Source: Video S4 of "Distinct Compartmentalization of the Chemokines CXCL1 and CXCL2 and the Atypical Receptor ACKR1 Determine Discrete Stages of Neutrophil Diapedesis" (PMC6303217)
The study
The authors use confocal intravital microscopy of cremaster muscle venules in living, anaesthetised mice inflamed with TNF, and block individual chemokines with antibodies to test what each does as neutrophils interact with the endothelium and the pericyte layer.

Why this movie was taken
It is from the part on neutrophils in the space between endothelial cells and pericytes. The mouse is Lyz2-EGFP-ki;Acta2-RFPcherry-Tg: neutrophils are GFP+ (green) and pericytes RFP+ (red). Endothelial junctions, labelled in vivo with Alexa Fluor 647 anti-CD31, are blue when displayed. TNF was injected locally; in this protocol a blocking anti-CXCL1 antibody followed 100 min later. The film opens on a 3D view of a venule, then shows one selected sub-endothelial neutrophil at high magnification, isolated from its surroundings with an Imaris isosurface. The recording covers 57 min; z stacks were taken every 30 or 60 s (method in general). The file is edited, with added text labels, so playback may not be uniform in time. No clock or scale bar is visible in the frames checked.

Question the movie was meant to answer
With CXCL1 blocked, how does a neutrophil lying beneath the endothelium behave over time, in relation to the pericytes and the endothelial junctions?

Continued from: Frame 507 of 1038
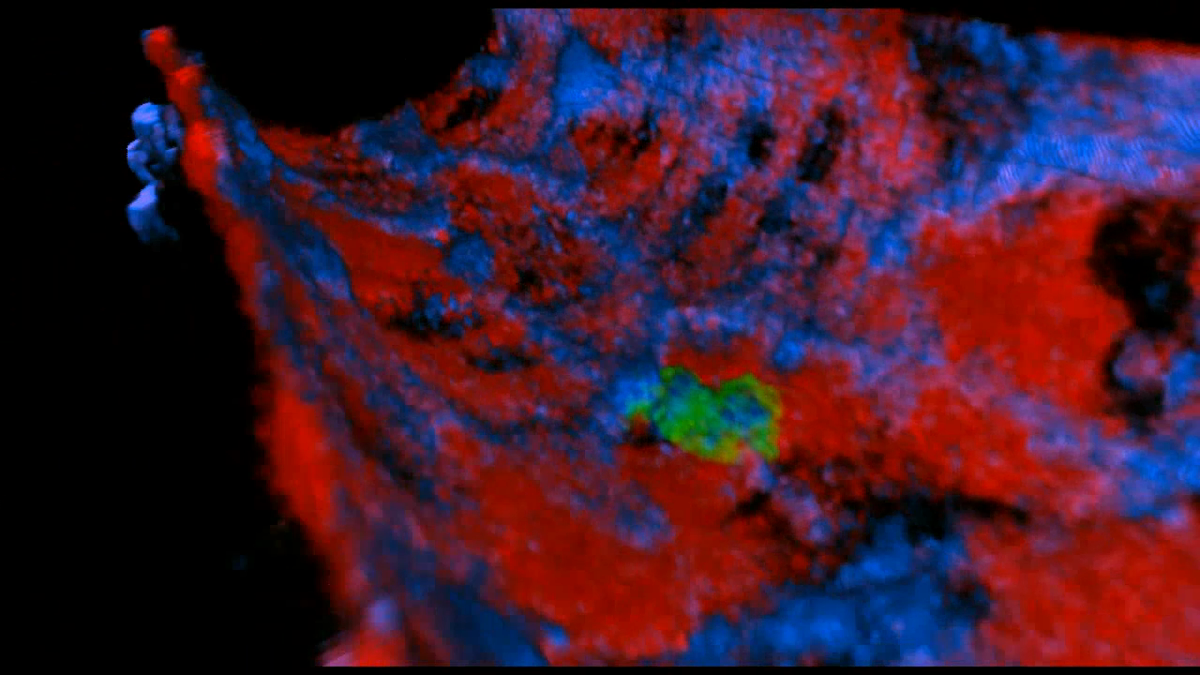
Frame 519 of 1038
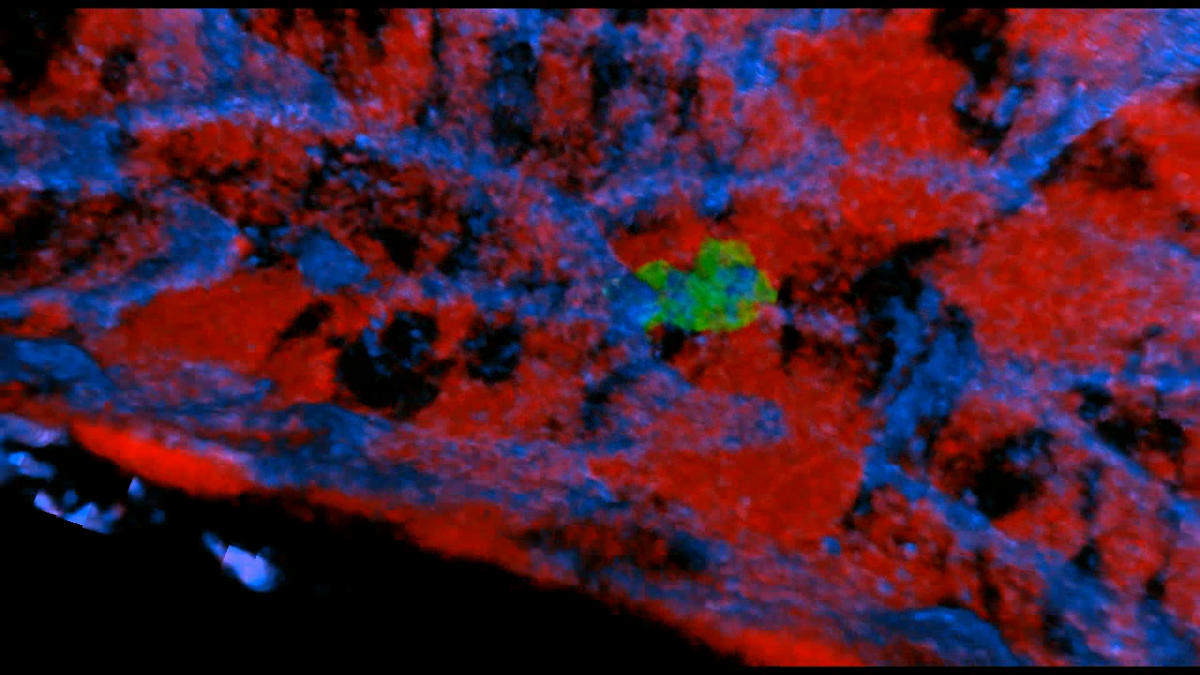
The neutrophil is still held at one moment, its lobes unchanged while cell and wall swing together, so anti-CXCL1 remains untested. Through this much larger swing, CD31 stays at the cell's end away from the large pericyte gap and across its middle, the best support yet that endothelial borders lie close against it.

The endothelium now reads more clearly as a network, with CD31 bands enclosing patches where pericyte RFP shows through. Several bands seem to converge near that CD31-rich end, perhaps a multicellular corner. In other work neutrophils prefer such tricellular corners in cultured endothelium, and leukocytes also cross them in inflamed cremaster (reviewed in PMC8121105), but this cell's entry route is not shown.

From here CD31 forms a distinct band across the large gap, with dark space alongside. That is probably a border of endothelium spanning the opening.

CD31+ fragments sit just outside the RFP+ edge, possibly neighbouring capillary endothelium or CD31-bearing blood cells.

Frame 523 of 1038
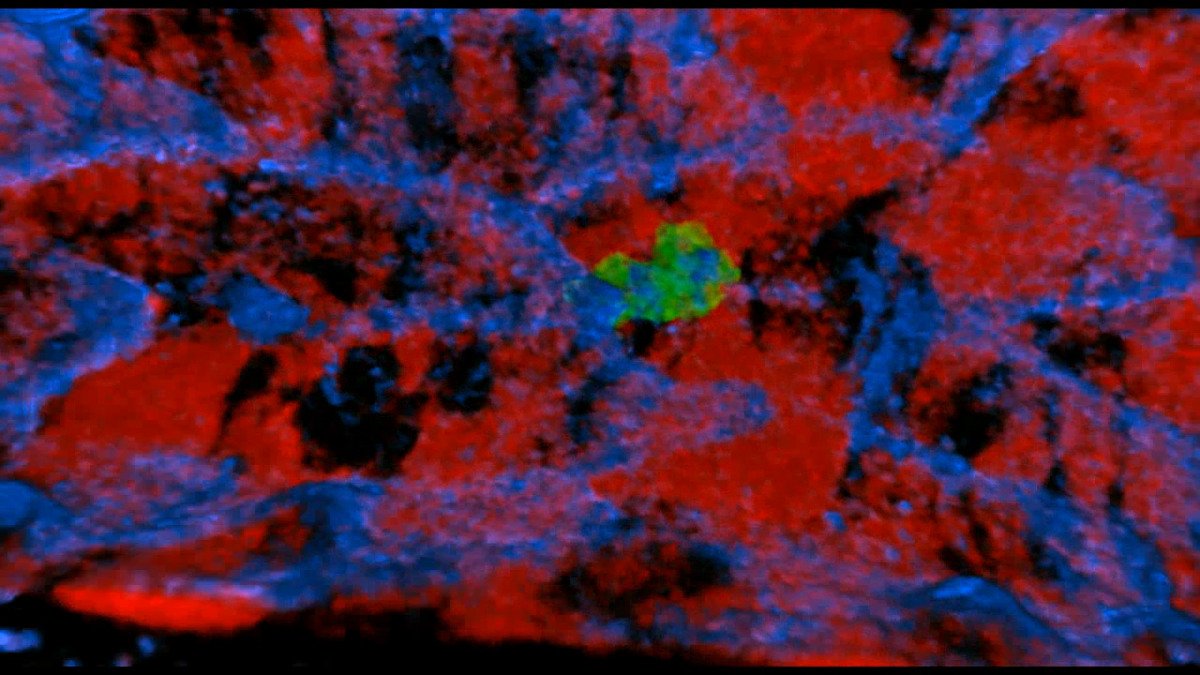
The neutrophil is still held at one moment: its lobes and notch persist while the view turns back toward the luminal face, so anti-CXCL1 remains untested. CD31 stays over its end away from the large pericyte gap and in patches across its middle, again with little slip. A faint CD31 strand, blended with RFP, also continues beyond the opposite end toward that gap. One endothelial border may therefore run over much of the cell, though the patches could belong to separate borders.

The flank wall opens out as it turns, showing RFP+ pericyte between CD31 bands where both were compressed before. The strongly RFP+ strip at the margin is probably a pericyte seen edge-on, not a cell with higher Acta2 promoter activity.

The CD31+ fragments outside the wall have straight, cut-looking edges, so their outlines come from cropping and say little about cell shape. They may still be pieces of a neighbouring CD31+ vessel trimmed when this venule was isolated.

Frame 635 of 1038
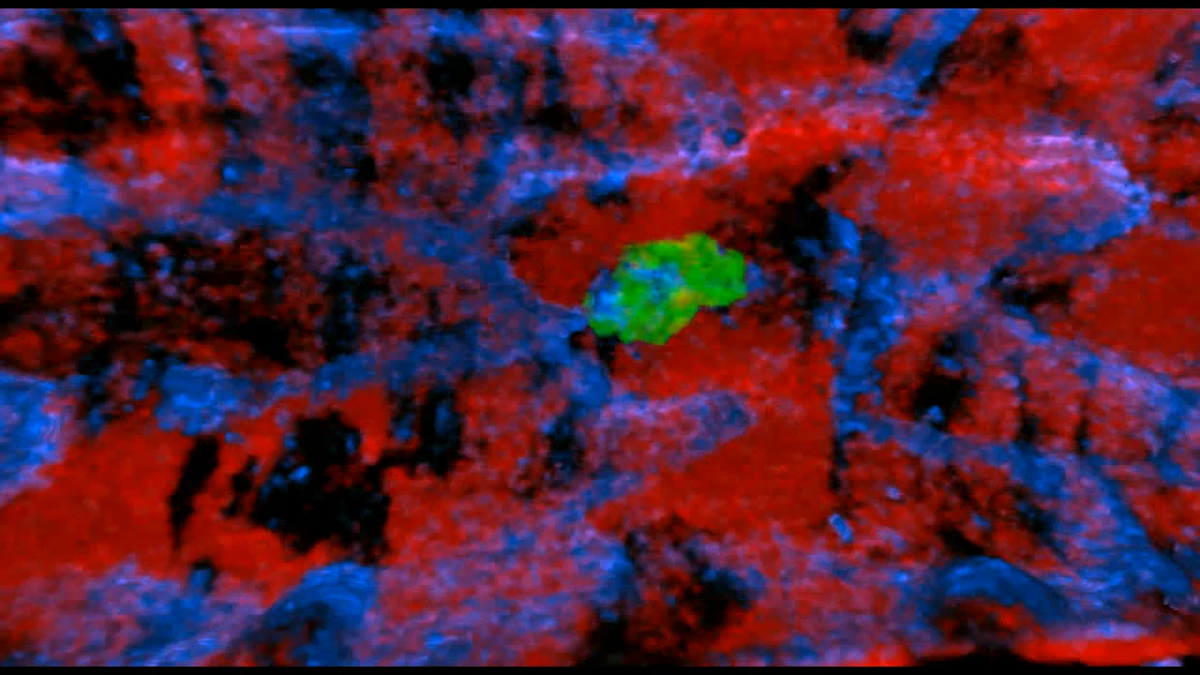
The neutrophil is alive to its surroundings but going almost nowhere: once the view settles it changes shape repeatedly while the pericyte gaps and main CD31 bands hold position, so time-lapse is now running. Taking successive volumes as a minute apart, this is about the first 20 min. The cell starts with a thin process at the CD31-rich corner, then at 5-7 min stretches toward the large pericyte gap. It swings back to spread lobes at the corner from about 8 to 18 min, with a side lobe over the pericyte sheet in between, and ends as a compact oval shifted toward the gap again. The centre of the cell ends about a quarter of a cell length from where it began, and it has not entered the gap.

Actin-driven protrusion probably continues on both sides without a stable leading edge. Loss of CXCL1 guidance could produce this, but one cell without a control cannot show it. The nearby gaps keep their outlines, so exit is not being helped by visible pericyte opening.

The corner lobe several times shows strong GFP with little CD31 over it; part may have entered a junction, though rendering could explain this. These changes involve the whole cell and far exceed any raggedness of the isosurface.

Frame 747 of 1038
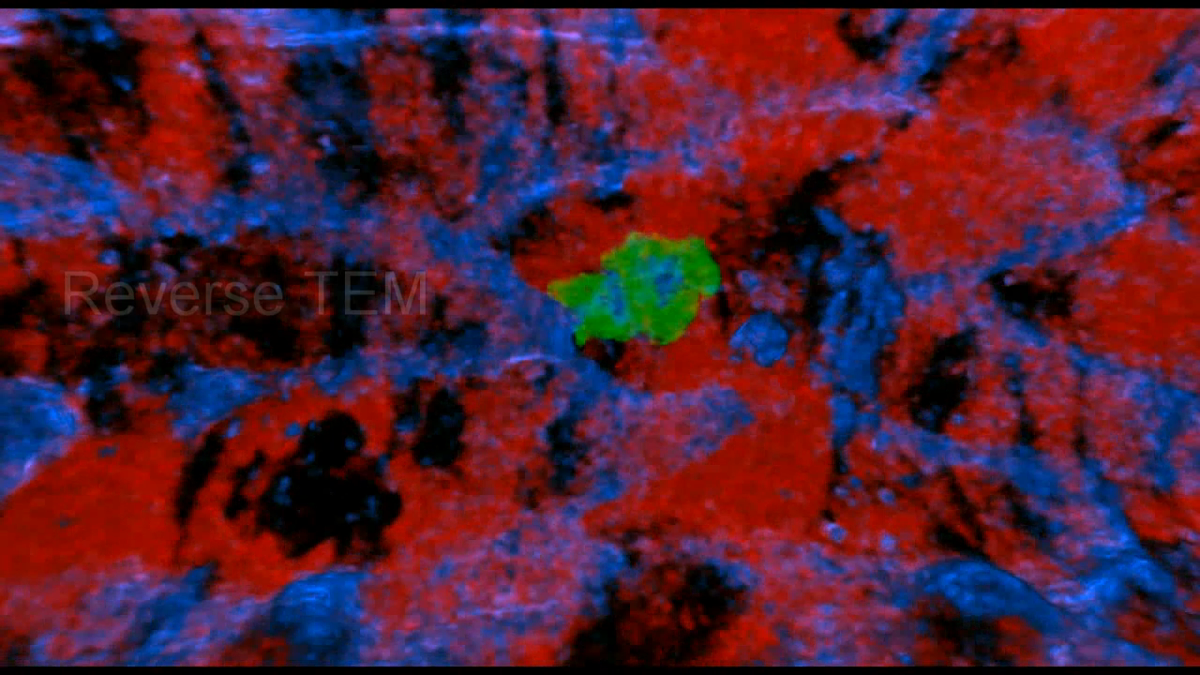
The neutrophil is still probing in both directions without committing to either. Over roughly 20-42 min it stretches both ways, extends a strongly GFP+ lobe to the CD31-rich corner, withdraws it, pushes toward the large pericyte gap, compacts, reaches toward the gap again, then returns to the corner. Its centre stays within about a third of a cell length throughout. Repeated reversals fit active protrusion without a lasting front. Reduced CXCL1 guidance could explain this, but so could local confinement.

The authors now label this reverse TEM, return through endothelium toward the lumen. The last lobe overlaps the corner where several endothelial borders seem to meet, which strengthens the idea that this is the attempted route. CD31 still covers the cell's middle and the lobe's edge, and no clear junctional opening is visible, so passage is not yet shown.

The pericyte gaps barely change. A small CD31+ body sits about a cell length off for many minutes, then crawls down the gap side of the neutrophil, reaches its edge at about 41 min and is already past it a minute later. It is perhaps another leukocyte on the endothelium; isolating one cell's GFP would hide its identity. The neutrophil's next move to the corner follows this passage, but nothing shows that one caused the other.

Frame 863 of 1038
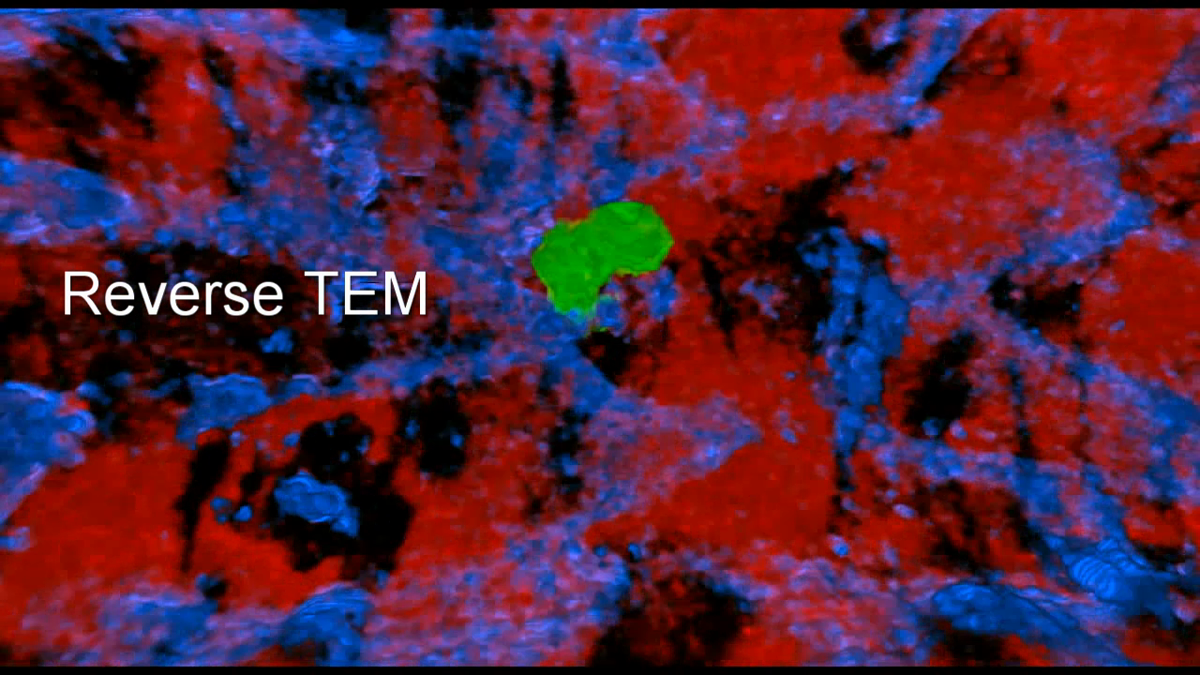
The neutrophil now goes back through the endothelium toward the lumen. At about 42-45 min it is still beneath, stretching and then broadening with CD31 over its middle. Within the next minute it commits to the CD31-rich corner: a rounded front appears there as solid GFP that hides CD31, while the part toward the large pericyte gap stays veiled. The front then extends well past the corner, and by about 49 min the body has rounded up over it, leaving a small CD31-veiled tail. In the last two minutes the exposed body swings round the corner to its other side, still with a trace of veiled tail at its rear. Seen from the luminal side, this front-to-rear reversal in layering is strong evidence of passage, most of it completed in four to five minutes; the identical views midway are a playback hold, not a pause by the cell.

This supports the corner as the attempted route, although no clear junctional pore is resolved. The tail is probably being pulled through by rear contraction. The nearby pericyte gaps barely change, so forced closure of exits is unlikely. Weakened CXCL1 retention beneath the endothelium could favour return, but one cell without a control cannot establish that.

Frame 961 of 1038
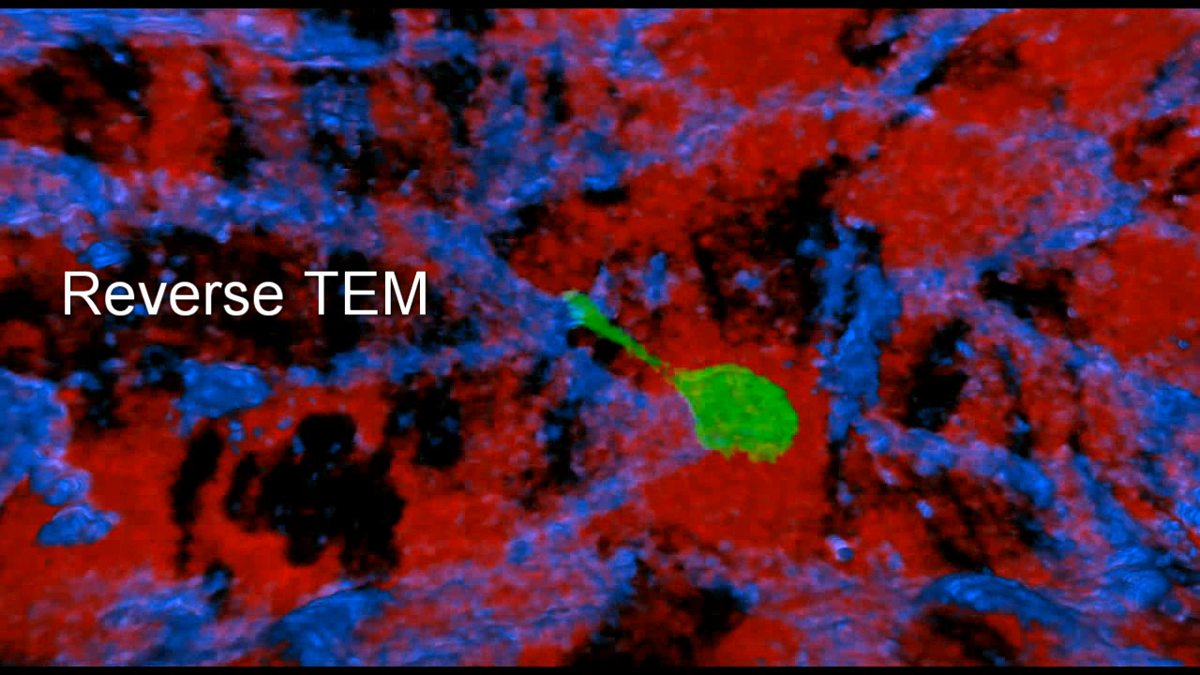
The neutrophil crawls away from its crossing site along the luminal face of the endothelium, but its rear stays behind. Over about 51-54 min the body swings back and comes to lie directly above the place it had occupied beneath the endothelium, now with solid GFP. It keeps turning, broadens and pushes away from the CD31-rich corner while a narrow tail stays there; in the last minute it advances roughly a cell length, drawing the tail into a thin tether about as long as the body. The body hides the CD31 under it, supporting a luminal position, whereas CD31 veils the tether's tip. The cell also covers at least a quarter less area than it did underneath, as expected of a cell flattened in the narrow cleft that rounds up once free.

The tether's tip stays close to where the cell came through. The rear is probably still gripped in or beneath the junction, or adheres to its rim, while the front pulls forward. The tether persists in the identical last views, so release is not shown.

A CD31+ body, perhaps another leukocyte, moves stepwise the opposite way along the wall. If it too is luminal, blood flow alone cannot explain both movements. The pericyte gaps hold their outlines, so return still does not reflect closed exits.

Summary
In TNF-inflamed venules, neutrophils cross the endothelium, crawl in the cleft above the pericytes, and normally exit through pericyte gaps. Up to about frame 550 the film shows a still volume: many neutrophils occupy the wall, few are assigned to the sub-endothelial space, and one is isolated, pressed against a fairly continuous pericyte sheet with several gaps within about a cell length and CD31 over it. Time-lapse then runs through 58 distinct volumes, which fits one a minute over the stated 57 min; playback slows roughly threefold for the return. For about 45 min the cell repeatedly extends and withdraws lobes toward a large gap and toward a CD31-rich corner, with almost no net displacement. At about 46 min its front emerges at the corner, and over four to five minutes its GFP changes from CD31-veiled to uncovered, front first, consistent with passage back through the endothelium. It then swings back over its former site on the luminal face and, in the last minute, advances about a cell length, trailing a thin tether to the corner. Nearby pericyte gaps barely change throughout.

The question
This movie answers the question clearly for one cell, but only partly for CXCL1's role. With CXCL1 blocked, the sub-endothelial neutrophil probes without a lasting direction for about 45 min, does not enter the large pericyte gap, and returns toward the lumen at a place where endothelial borders seem to meet, then crawls luminally with its rear still attached. The layering reversal is the main evidence, and the companion control-antibody movie shows the opposite change, exposed to veiled, when a neutrophil crosses outward; no junctional pore is resolved. In the companion TNF-only movie a sub-endothelial neutrophil instead travels nearly three cell lengths along the pericytes and enters a gap; in other work this phase lasts about 20 min (PMC9672103). The contrast fits CXCL1 helping to guide neutrophils along pericytes or hold them beneath the endothelium. It is one cell against one, without frequencies, so the movies cannot show that blockade caused the return. The effect may also depend on context: in inflamed aged venules, where CXCL1 builds up at junctions, anti-CXCL1 reduced reverse migration (PMC8284598).

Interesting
1. *A persistent tether at the crossing site.* The rear may be gripped by the junction or by integrin adhesion that fails to release. The tether is clear; its cause is a guess. Test by imaging junctional VE-cadherin and neutrophil integrins at higher resolution, or by blocking LFA-1 or Mac-1 once the tether forms.

2. *Return at a probable multicellular corner, probed repeatedly first.* The cell may reuse a weak point, perhaps its entry site, which was not filmed. I am fairly sure of the location, unsure of the corner's architecture and of reuse. Test by tracking cells from entry to return and comparing corners with two-cell borders.

3. *Exits left unused.* The nearest large gap lies within half a cell length and keeps its outline, so finding or entering it may be limited by guidance rather than by pericyte closure. Moderately sure; basement membrane is unseen. Test by labelling laminin or collagen IV and comparing gap entry with control and anti-CXCL1 antibodies.

